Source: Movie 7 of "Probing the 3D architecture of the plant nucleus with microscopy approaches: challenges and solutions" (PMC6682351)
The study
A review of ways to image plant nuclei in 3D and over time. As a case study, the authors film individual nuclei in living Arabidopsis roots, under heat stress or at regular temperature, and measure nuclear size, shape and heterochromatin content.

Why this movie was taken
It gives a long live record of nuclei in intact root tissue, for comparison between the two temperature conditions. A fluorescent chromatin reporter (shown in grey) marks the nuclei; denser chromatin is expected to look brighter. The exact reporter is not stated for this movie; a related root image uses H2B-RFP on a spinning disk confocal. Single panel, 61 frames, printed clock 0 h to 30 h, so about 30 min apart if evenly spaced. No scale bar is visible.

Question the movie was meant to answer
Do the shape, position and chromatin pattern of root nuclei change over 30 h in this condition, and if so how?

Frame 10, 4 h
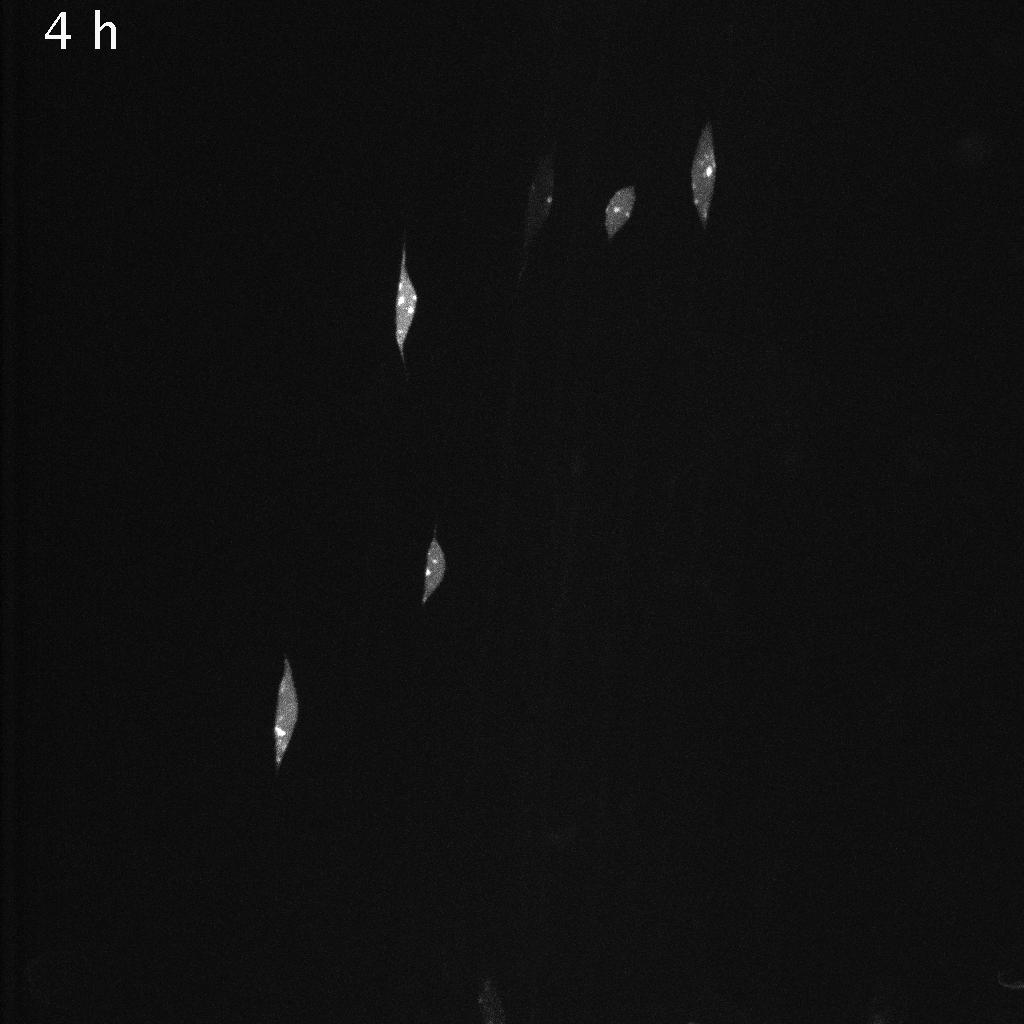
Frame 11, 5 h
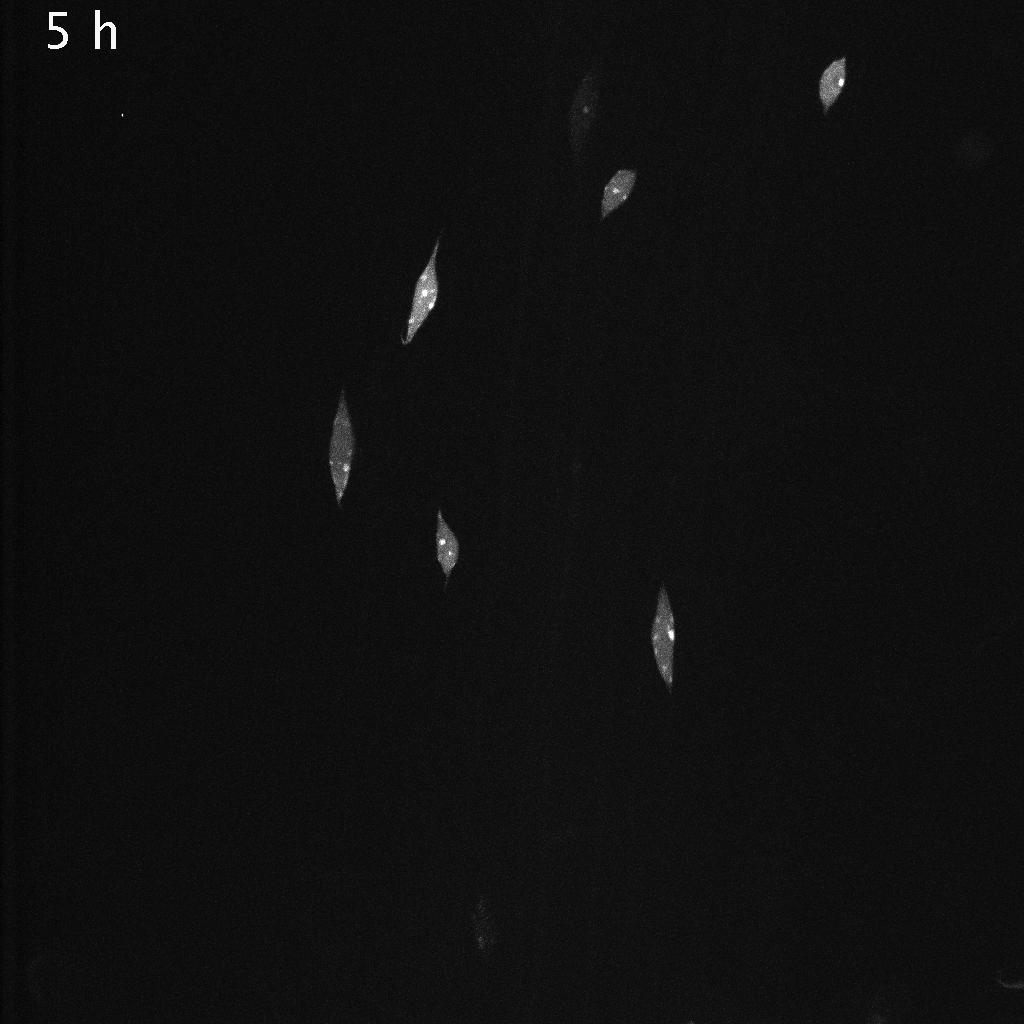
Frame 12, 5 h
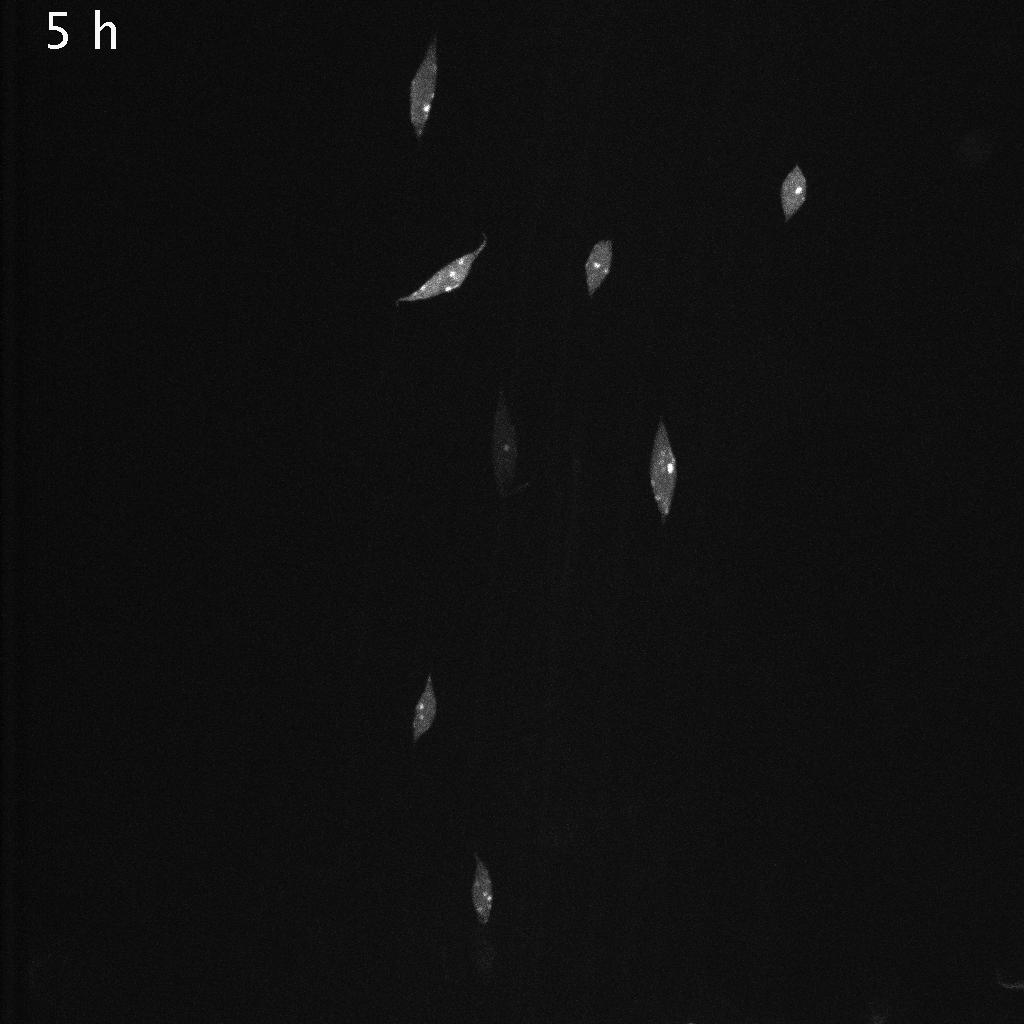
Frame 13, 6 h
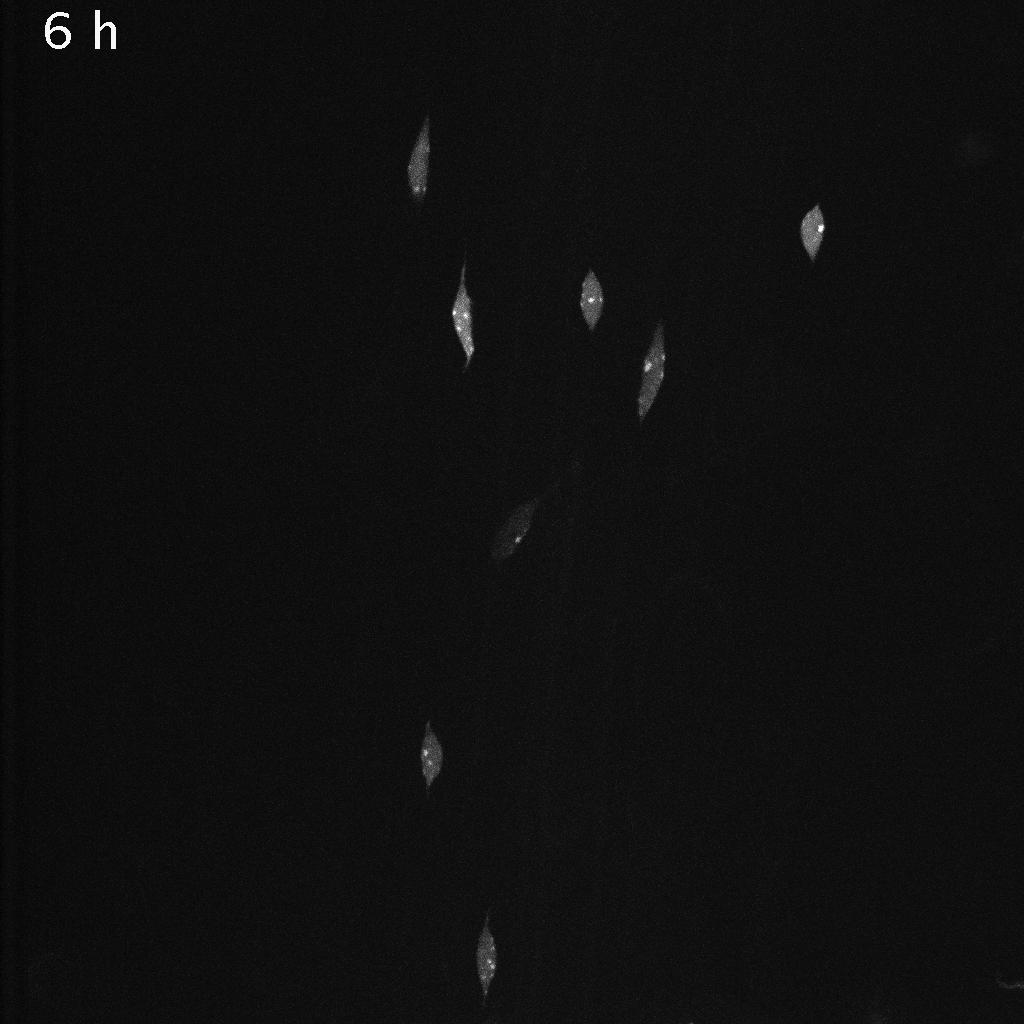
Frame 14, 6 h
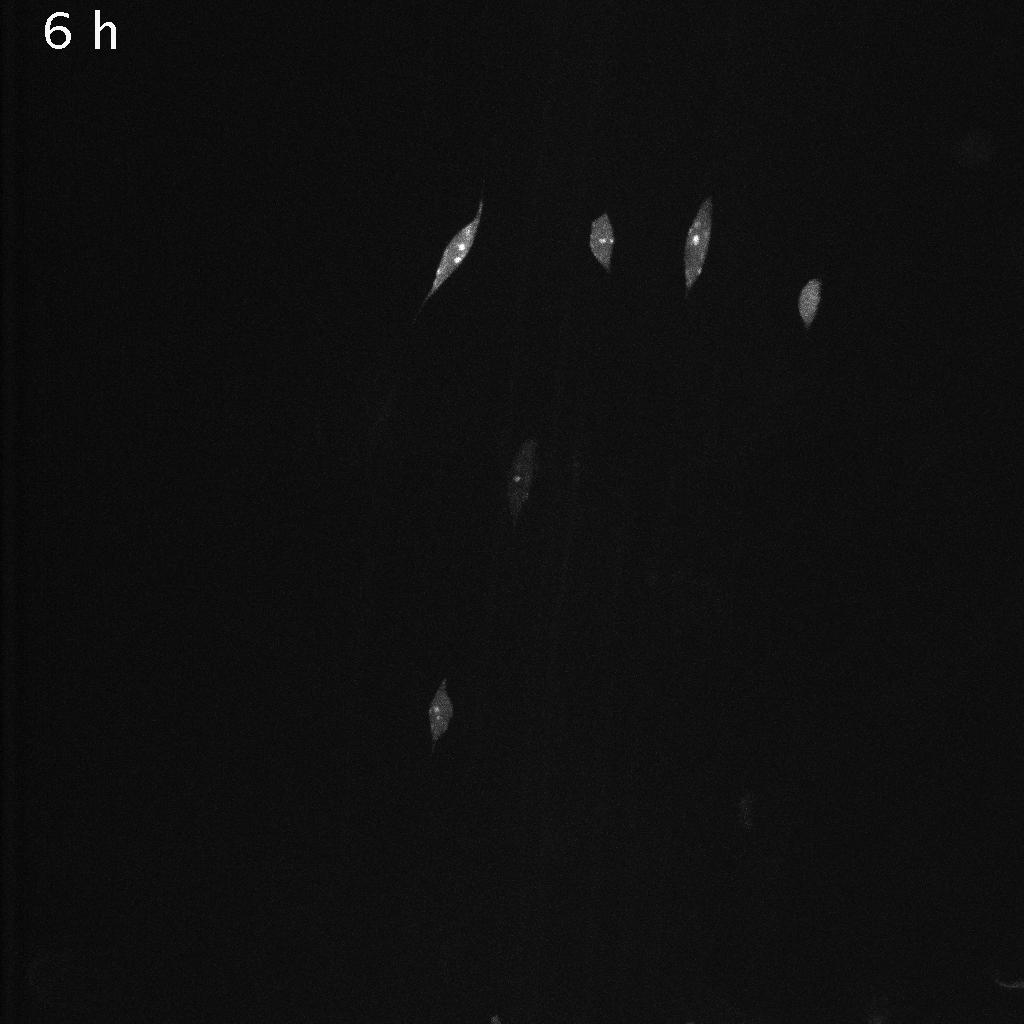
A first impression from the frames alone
Two neighbouring nuclei change direction together far more often than expected. Seen: by eye, the short and dim nuclei move the same way in most comparable sampled steps, by unequal distances. Examples are down-down around 5 to 6 h, up then down around 11 to 14 h, and nearly every step from about 22 to 30 h. Clear disagreements occur near 9 h and around 15 to 17 h. Over the same steps the right spindle often opposes the short nucleus, and fixed background structures do not share the movement. Inference: adjacent cells may share a streaming direction or signal for hours, so transport may not be fully cell-autonomous. The notes dismissed the pairing from a few steps; it recurs across the movie. The pair was picked after viewing and not all frames are shown, so chance is still open.

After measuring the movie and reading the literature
Paired nuclear movement is within chance range
Two neighbouring root nuclei moved in the same direction in 31 of 47 half-hour steps, but how far they moved is unrelated and picking the best of 15 pairs gives such agreement by chance about one time in five, so no signal between cells is needed to explain it.

In root cells kept at ordinary temperature, nuclei travel far up and down their own cells. The first reader noticed a short nucleus and a dimmer one in the next lane often moving the same way, and proposed shared streaming or signalling.

Some tests could not be run: there is no second mock root, no finer time step and no manipulation of cell connections. What follows concerns one pair in one root.

The impression is in the pixels. From frame 10 the pair moved in the same direction in 31 of 47 steps (nominal p=0.02), and in 24 of 34 steps on the frames shown to the reader. Drift is not the cause: a bright remnant followed in frames 26-44 wandered about 1 pixel, against typical nuclear steps near 50.

The link is weak under test. Distances moved are unrelated: r=0.08, interval -0.15 to 0.29. To frame 44 agreement is only 18 of 30. It is 14 of 18 for steps with both frames shown and 17 of 29 for the rest. Six nuclei make fifteen pairs, and shuffled steps give some pair this much agreement 20% of the time. A non-adjacent pair does as well, 23 of 34. The right spindle does not oppose the short nucleus: 14 of 27 the same way.

One measurement goes against me. In frames 44-61 adjacent lanes agreed more than distant ones, p=0.015, uncorrected over four windows; over frames 10-61 it is p=0.077. Sensitivity is also limited: injecting 40% of one nucleus's motion is caught 84% of the time, but 20% only 36%. Weak coupling stays open.

The heat-stress movie gives no support. Nearest-lane pairs agreed in 25 of 61 steps early on and no more than far pairs later, but its nuclei barely move. The other two movies are registered recordings of growing tissue and cannot test it.

Displacement grows little after the first few frames. A published root nucleus moved at 2.4 um/min while another in the same tissue moved 4 um in 70 min (PMC2424051), so reversals may be missed at half-hour spacing (inference).

The source identifies the mock treatment and describes high mobility. Its heat-stress section, Figures 1 and 6 and its supplement contain no paired analysis.

I conclude, at about 85%, that chance and the choice of one pair explain the observation. That the two nuclei move independently is inferred; the cause of their motion was not tested.

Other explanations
1) Real weak coupling of direction between neighbouring cells, about 9%. For: 31/47, 13/17 late, adjacent-lane excess late (p=0.015). Against: no link in distance; 18/30 before frame 44; near-lane pairs in Movie 6 agree 25/61. Mechanism (streaming, signal) untested.
2) Stage, tissue or stitching shift shared by both, about 2%. The source says fields of view were stitched in this case study. Against: hook remnant sd about 1 px in frames 26-44, other pairs do not share the movement.
3) Tracking errors where S and D overlap (1, 2, 25, 33) or D is lost (4, 29), about 2%. Against: S is about four times brighter, lies within 15 px (sd) of its lane, and 6 px jitter leaves agreement at 57-69%.
4) Contact or one shared cell, under 2%. They keep separate lanes; overlap is in a maximum projection. Inference: no membrane marker.

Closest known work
PMC2424051 (opened, passages), nearest: tracked 4 nuclei in Arabidopsis root at 1 min intervals; one moved 122 um over 70 min at 2.4 um/min, another in the same tissue moved 4 um. Same: long-range, unequal nuclear travel within one root. Differs: no test of paired direction. At that speed a nucleus could travel about 70 um in 30 min, so reversals may be missed here (inference).
PMC6682351 (source, opened): high mobility at regular temperature, no pairs.
PMC3982112 (opened, passages): review of plant nuclear movement; passages found do not describe coordination between neighbours.
PMC13200780 (opened, passages): WIT-WIP-SUN with myosin XI-i needed for nuclear movement in mature root hairs, a within-cell mechanism.
PMC14975 could not be opened. Searches gave no title on coordinated neighbouring plant nuclei. Left as new: only an unproven, weak sign agreement in one pair.

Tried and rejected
Early/late split: late excess 13/17 fails the best-of-15 correction (p=0.18), though the adjacent-lane comparison in the same window gives p=0.015. Larger steps only: 15/24 over 20 px, 8/12 over 50 px, no clear sharpening. Lags -2 to +2: no positive lag effect; +1 is low, 16/46. Movie 6 late, 8 tracks, 23 pairs: nearest lanes 48%, farthest 56%. Movie 6 early, 6 automatic tracks, 10 pairs: nearest lanes 25/61, middle 21/40, far 13/30; identities not checked by eye and the linker favours slow nuclei. Positive control from real neighbours in Movies 5 and 3 failed (agreement 0.52-0.53; registered movies), so injected motion was used.

